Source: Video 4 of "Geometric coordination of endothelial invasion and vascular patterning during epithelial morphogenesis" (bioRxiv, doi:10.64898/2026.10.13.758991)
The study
The authors use two-photon live imaging, drug treatments and modelling to study how endothelial cells (cells of blood vessels) behave around the epithelial tubule of the embryonic mouse epididymis while the organ takes shape.

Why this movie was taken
To follow endothelial cells and the tubule together in one explant over many hours. An E15.5 epididymis is cultured ex vivo; no drug treatment is mentioned. The reporter is most likely Hoxb7-myr-Venus (not stated in this movie's legend), a membrane-anchored Venus that labels both the epithelial tubule and endothelial membranes. Single greyscale panel, so both tissues appear in the same white signal; no structures are labelled in the frames seen. The printed clock runs from −680 to 640 min over 133 frames, about 10 min per frame; time zero is a reference point chosen by the authors. Scale bar 50 µm.

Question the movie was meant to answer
How do the shape of the tubule and the position of nearby endothelial cells relative to it change, if at all, over time?

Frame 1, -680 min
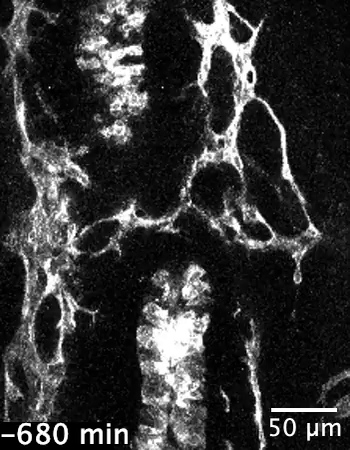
The embryonic epididymis is a single epithelial tubule, derived from the Wolffian duct, that lengthens and begins to coil within loose mesenchyme. An endothelial plexus grows in the same mesenchyme. Other work shows that vessels extend by sprouting, with VEGF-guided tip cells sending out filopodia, and remodel by fusing, pruning and endothelial migration. Epithelium and mesenchyme could guide these cells by secreted signals, while a bending tubule could also displace or make room for them. Following both tissues together tests whether vessel position and tubule shape change in step.

At this point the plexus is already a connected mesh around the tubule. Endothelial cells form a broad, dense tract along one flank, open loops on the other, and a thin bridge crossing between two visible tubule segments. These segments are probably parts of one tubule that leaves the optical plane between them; their patchy membrane signal outlines individual epithelial cells. Mostly unlabelled tissue, presumably mesenchyme, separates vessels from epithelium by roughly 30–60 µm. Fine processes from the dense tract and a blind-ended, bulb-tipped extension from the looped side suggest active sprouting, though one frame cannot distinguish growth from retraction. The segments look fairly straight here, with no clear bend in this plane.

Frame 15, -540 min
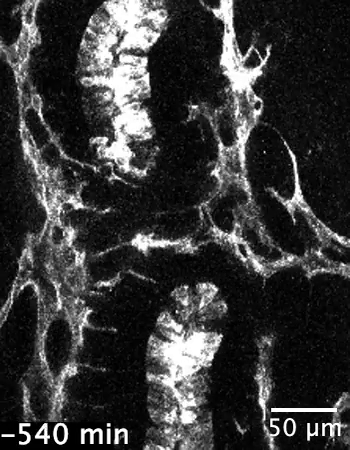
Endothelial cells are remodelling the plexus quickly, and some sprouts now reach toward the epithelium. A thin branch from the dense tract lengthens past the upper tubule segment and curves beneath its end, closing most of the gap there. Other fine processes from the tract point toward the lower segment. On the looped side, the tubule-facing wall of one loop opens by about -610 min, leaving a branched tip directed at the epithelium, while neighbouring loops narrow. The bridge's small loop also opens, and its link to the tract thins. This looks like sprouting together with pruning, though strands may also leave the plane. The bulb-tipped extension shortened and disappeared, so it was probably a retracting process rather than a growing sprout.

The upper segment now shows more of its columnar wall and a bowed outer flank. That could be early bending, or simply more tubule entering the optical plane. The tubule-directed processes would fit an attractive epithelial cue, but this movie alone cannot show one.

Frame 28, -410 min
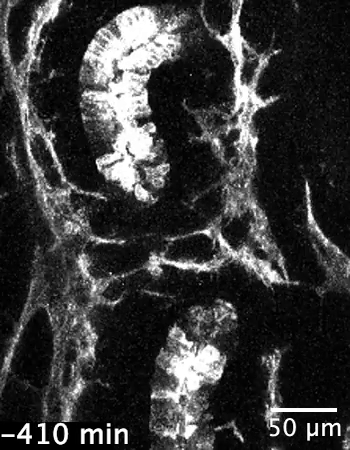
The upper tubule segment now forms a clear C-shaped bend, with its concave side facing the looped part of the plexus. This supports real curvature rather than only a changing optical plane, although tissue drift also brings more of the arc into view. Its inner wall turns more sharply, perhaps through epithelial growth and local mechanics.

Endothelial remodelling differs around the tubule. On the concave side, the branched tip persists and spreads into a web with fine processes, but makes little net progress toward the epithelium. Between the segments, sprouts from both flanks lengthen toward each other and nearly meet; one also helps enclose a new small loop above the bridge. Away from the tubule, a thin loop strand breaks by about -450 min, leaving a tapered end, consistent with pruning.

The dense-tract branch beneath the upper segment has pulled back, so its earlier approach was transient. The bridge's link to that tract has strengthened rather than been pruned. Bending and endothelial persistence coincide here, but which drives which remains open.

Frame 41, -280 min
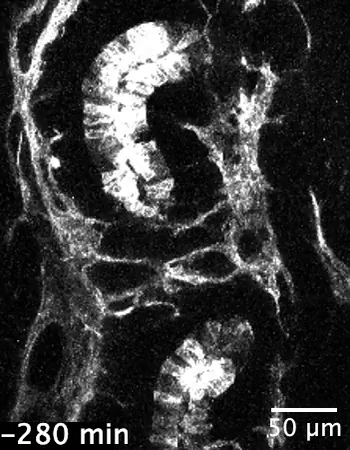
Endothelial cells are proliferating and fusing while the upper segment's C-bend keeps closing. On its concave side, the sprout sends a slender leading process into the hollow, to within about 16–18 µm of the epithelium between -370 and -330 min, before it shortens to roughly 22 µm by -280 min. By -320 min the cell behind it rounds up; by -300 min there are two compact round bodies, and by -280 min they have flattened back into the sprout. This sequence strongly suggests mitosis, though no chromosomes are labelled. The front keeps pointing at the epithelium throughout, so the sprout apparently gains a cell without losing its polarity.

Sprouts between the segments now join: the upper strand spans from tract to bridge by about -370 min, closing a loop, and a fainter arc beneath the upper segment nearly or fully connects the flanks. A longer sprout curves over the lower segment's end.

The looped plexus loses its upper strand, probably through pruning or departure from the plane, while its cells merge into a broader sheet beside the concavity. The fold deepens from roughly 18 to 27 µm and the lower segment leans further over, although tubule entering the plane adds to this. Endothelial division and tubule bending therefore run together.

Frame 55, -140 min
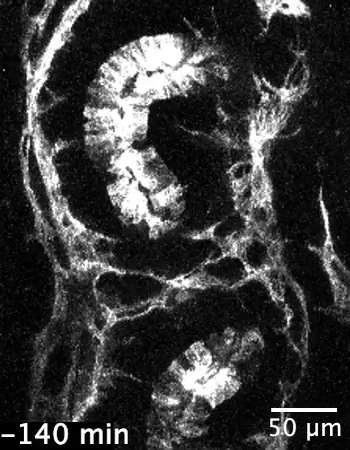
Endothelial cells are reshaping the plexus more than adding to it, while the tubule around them goes on folding. Beside the concavity, the broad sheet develops small gaps from about -260 min and partly resolves into a dense cord with small loops, topped by a fan of fine processes by -140 min. This is probably cell rearrangement into a meshwork, though some cells may have left the plane.

The sprout in the hollow blurs and seems to shorten between -230 and -190 min, then shows a slender process again, about 17–20 µm from the epithelium. It repeatedly probes the same space without reaching the tubule. A separate faint thread briefly spans from the plexus toward the lower limb at about -270 min, and its far end lingers beside that limb afterwards, so very fine processes may touch where the sprout itself does not. Processes on the convex side stay short.

The free sprout above the lower segment joins the bridge by roughly -190 min, consistent with anastomosis, and strands from the looped side lengthen around that segment. The arc beneath the upper segment is now clearly interrupted, so its earlier link was transient or incomplete.

The C-bend closes measurably: the fold deepens from about 27 to 40 µm and its inner corner squares off. The sprout is thus trying to advance in a hollow whose walls are still moving.

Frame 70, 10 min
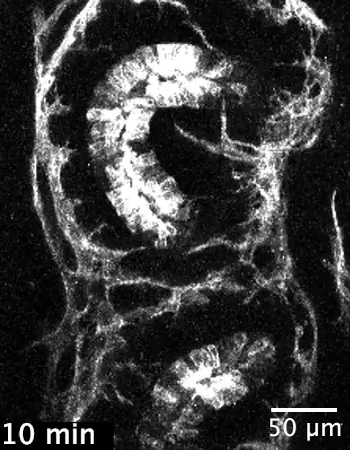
Endothelial cells on the concave side have turned a hesitant, probing sprout into a stable forked one, while the tubule keeps folding around it. From about -120 min the faint sprout in the hollow thickens at its base, and by -90 min it carries two clear arms that persist. The main arm still points at the inner bend and stays roughly 20 µm short along its length. The side arm already reaches most of the way to the upper limb by -80 min, draws back a little by -30 min, then extends again to about 30 µm long and ends within several micrometres of the epithelium, though contact is not resolved. The doubled stalk could be two aligned cells, perhaps the earlier presumed daughters, or an opening lumen.

Behind it, a small tubule-facing loop breaks into short processes, and the fan spreads into a looped mesh, so support and exploration proceed together. Convex-flank processes mostly stay short, but a strand from above now nears the upper limb's outer side, so approach is not exclusive to the concavity.

The fold deepens from about 40 to 48 µm as the upper limb's inner wall swings toward the sprout. The main tip hardly moves meanwhile, so much of its closer approach to that wall comes from the epithelium. The thickening and forking are endothelial changes, possibly guided by epithelial signals or confined by the hollow.

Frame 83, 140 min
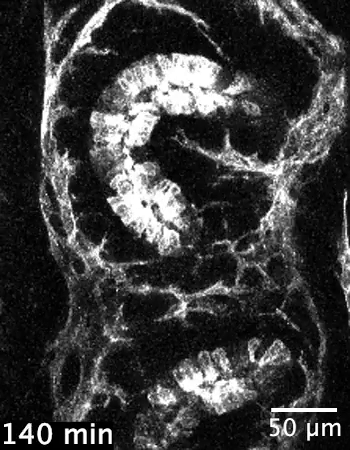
Endothelial cells in the hollow are consolidating the sprout rather than advancing it. The side arm loses about half its length by 30–50 min and then stays short, leaving a gap of roughly 10 µm to the upper limb, so its near-contact was transient exploration. The main arm persists, still about 15–20 µm from the inner bend, and its tip splits into fine processes by 120–140 min. The doubled stalk thickens around a rounded bulge at 80 min, then closes into a broad wedge. This favours cells joining or moving in from the base over a steadily opening lumen, though blood flow and cell borders are not visible.

Behind it, the looped mesh condenses into a smoother band, probably by cell alignment. The bridge's lower link to the dense tract breaks, consistent with pruning, while the strand from above stays beside the upper limb's outer wall.

The tubule folds further: the fold deepens from about 48 to 57 µm, the upper limb's inner wall swings toward level, and the lower segment now lies crosswise. The tip stays short of the epithelium while the hollow narrows around it. A dim wedge in the inner wall, already present earlier, probably marks weakly labelled epithelial cells rather than a new notch.

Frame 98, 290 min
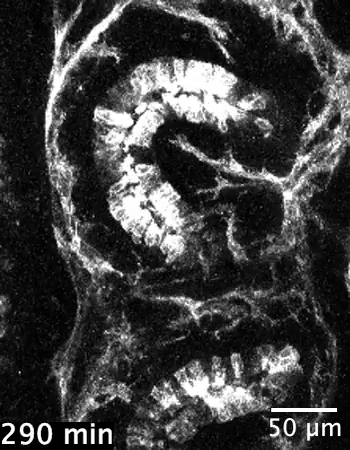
Endothelial cells are now opening a second route into the hollow while the first sprout holds its ground. From the same base, a strand that was only a faint streak at 140 min becomes a continuous branch by about 220 min, then brightens and forks, ending roughly 10–15 µm from the lower limb. Its progressive branching favours real outgrowth, although part of it probably rose into the optical plane.

The main arm still stops about 15 µm from the inner bend, and its side arm shrinks to a stub. Its stalk carries a rounded body near the base at 240 min that flattens by about 270 min, leaving a slimmer stalk; this could be a migrating or dividing cell, but daughters are not resolved. Behind it, the smooth band separates into strands with gaps, so its condensation was temporary.

Below the hollow, small loops give way to an upright strand. The tubule changes its mode of folding: the opening of the inner bend now holds nearly steady, but the upper limb grows longer in view and tilts slightly downward, so the fold deepens from about 57 to 68 µm. The new branch therefore appears without further pinching of the bend itself.

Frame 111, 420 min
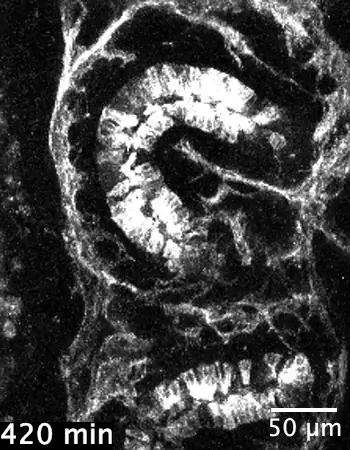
Endothelial cells are turning the forked sprout into a slimmer, simpler stalk and making connections elsewhere. The main arm's side stub swells and flickers until about 380 min and is then absorbed, while its stalk thins and straightens, probably as cells elongate along it. Its tip still stops roughly 10–15 µm from the inner bend. The second branch appears to join the main stalk midway from about 330 min, and its original strand to the base fades but remains. Its tip curves into a hook toward the lower limb without clear contact. This suggests a small anastomosis that may make the older root redundant.

Outside the upper limb, a beaded thread appears at about 380 min and by 420 min nearly or fully links the strand from above to the looped plexus. It could be a bridging process, or one entering the plane.

The inner bend keeps its opening and gains a smoother outer contour, while the upper limb lengthens in view and the fold deepens slightly, from about 68 to 73 µm. The tip's separation from the epithelium barely changes through this, so close approach appears limited, perhaps by local mesenchyme or matrix.

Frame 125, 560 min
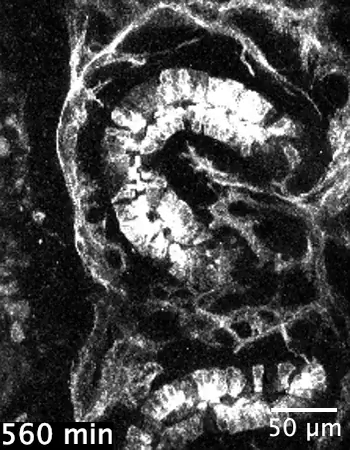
Endothelial cells are knitting the second branch into the plexus while the first sprout keeps probing. From about 440 min the hooked branch joins the upright strand below the hollow, and by 560 min it forms a small mesh beside the lower limb. Its midway link to the main stalk is no longer clear, whereas a strand to the base remains, so my suggestion that the older root was becoming redundant looks wrong. The main arm still stops roughly 10–15 µm from the inner bend, its tip splaying into fine processes by 540 min.

Outside the upper limb, the beaded bridge fades by 470 min; the strand from above then extends rapidly but ends freely, so that link was transient. The dense tract also sends longer, finer processes over the convex side, and the bridge's process appears to reach the lower segment. Late exploration is therefore not confined to the concavity.

The inner bend hardly narrows, though its corner becomes more angular and the fold deepens from about 73 to 78 µm as the visible upper limb lengthens. The front sprout therefore holds a nearly fixed distance from the bend while the tubule around it still changes.

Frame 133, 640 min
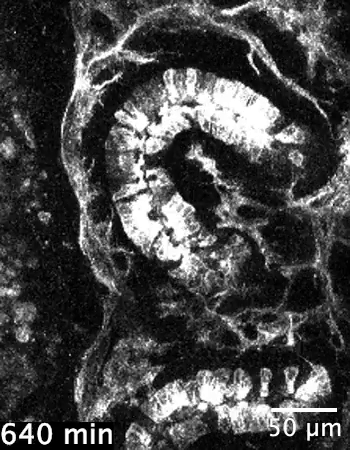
Endothelial cells in the hollow appear to be changing how the front sprout is anchored, without giving up its position. The main arm's stalk is split into two thin strands by 570 min, then its stretch toward the original base fades by about 600 min. The front shortens into a thicker, brighter body that now joins the mesh beside the lower limb, which still has a strand to the old base. This could be stalk pruning after a new connection formed, or cells moving toward the tip, although part of the stalk may have left the plane. The tip still stops roughly 10–15 µm from the inner bend.

From the old base, a short process extends to within several micrometres of the upper limb's end. The strand from above also lengthens along the outer wall, while the bridge's process to the lower segment is mostly lost from view.

The inner bend keeps its opening with a rounder corner, and the fold deepens slightly further, to about 83 µm. Across the movie, the sprout entered while the tubule was actively folding, then kept a stable separation as the fold continued to deepen. That fits active guidance, a local stop signal or confinement by the hollow, but cannot separate them.

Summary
The epididymal epithelium lengthens and folds inside mesenchyme, while endothelial cells remodel a plexus around it by sprouting, joining and pruning. At -680 min the visible tubule segments look straight, with vessels mostly 30–60 µm away. By -410 min the upper segment forms a C, and it keeps closing until about 200 min; after that the inner bend holds its opening while the limbs lengthen in view. On its concave side, an endothelial sprout enters the hollow during this folding, after -400 min, with a probable division within it. It falters around -200 min, then forks and is stable by 10 min. A second branch follows from about 220 min and joins a small mesh beside the lower limb by 560 min, and the front sprout appears anchored to that mesh by 640 min. From about 220 min its tip stays roughly 10–15 µm from the inner bend. Many other links, including the outer bridge at 420 min, were temporary.

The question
Both tubule shape and endothelial position change, but not in simple proportion. The fold deepens progressively, from about 18 µm (-410 min) to 27 (-280), 48 (10), 68 (290) and 83 µm (640). Part of this, especially late, comes from limbs lengthening or entering the plane: measured at a fixed distance along each limb, the limbs approach from about 99 to 64 µm by 210 min and then hardly change. The lower segment also turns from lengthwise to crosswise. The endothelial front starts about 40 µm from the epithelium, fluctuates between about 16 and 29 µm from -610 to -70 min, and narrows to about 13–15 µm by 220–290 min. It then holds that separation for some six to seven hours while the fold deepens by about another 20 µm. Some of the approach around time zero is the upper wall swinging toward a nearly stationary tip. The convex-side tract stays as an arc, though its gap to the outer wall also falls, from about 45 to 20 µm. Folding thus begins before the stable sprout and continues alongside it, but the tip's distance becomes uncoupled from further deepening. One explant, one optical plane and no perturbation cannot establish cause.

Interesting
1. The leading endothelial tip keeps a nearly constant separation for hours while the fold changes, although finer processes approach within several micrometres elsewhere. Matrix, mesenchymal cells or a local inhibitory signal might hold it back. I am confident of the in-plane gap, but not of its cause. Matrix and mesenchymal labelling with 3D imaging, then local matrix digestion or VEGF inhibition, would test this.

2. A cell in the sprout rounds up, appears as two bodies and flattens again (-320 to -280 min) while the front keeps pointing inward. Division may supply cells without stopping guidance. I am fairly confident; a nuclear reporter would confirm it, and blocking proliferation would test its importance.

3. The sprout seems to exchange its old root for a connection near the lower limb (560–640 min). Local anastomosis could permit pruning of the original stalk. My confidence is low to moderate, because the stalk may have left the plane. Full z-stacks, single-cell endothelial tracking and lumen markers would distinguish these possibilities.

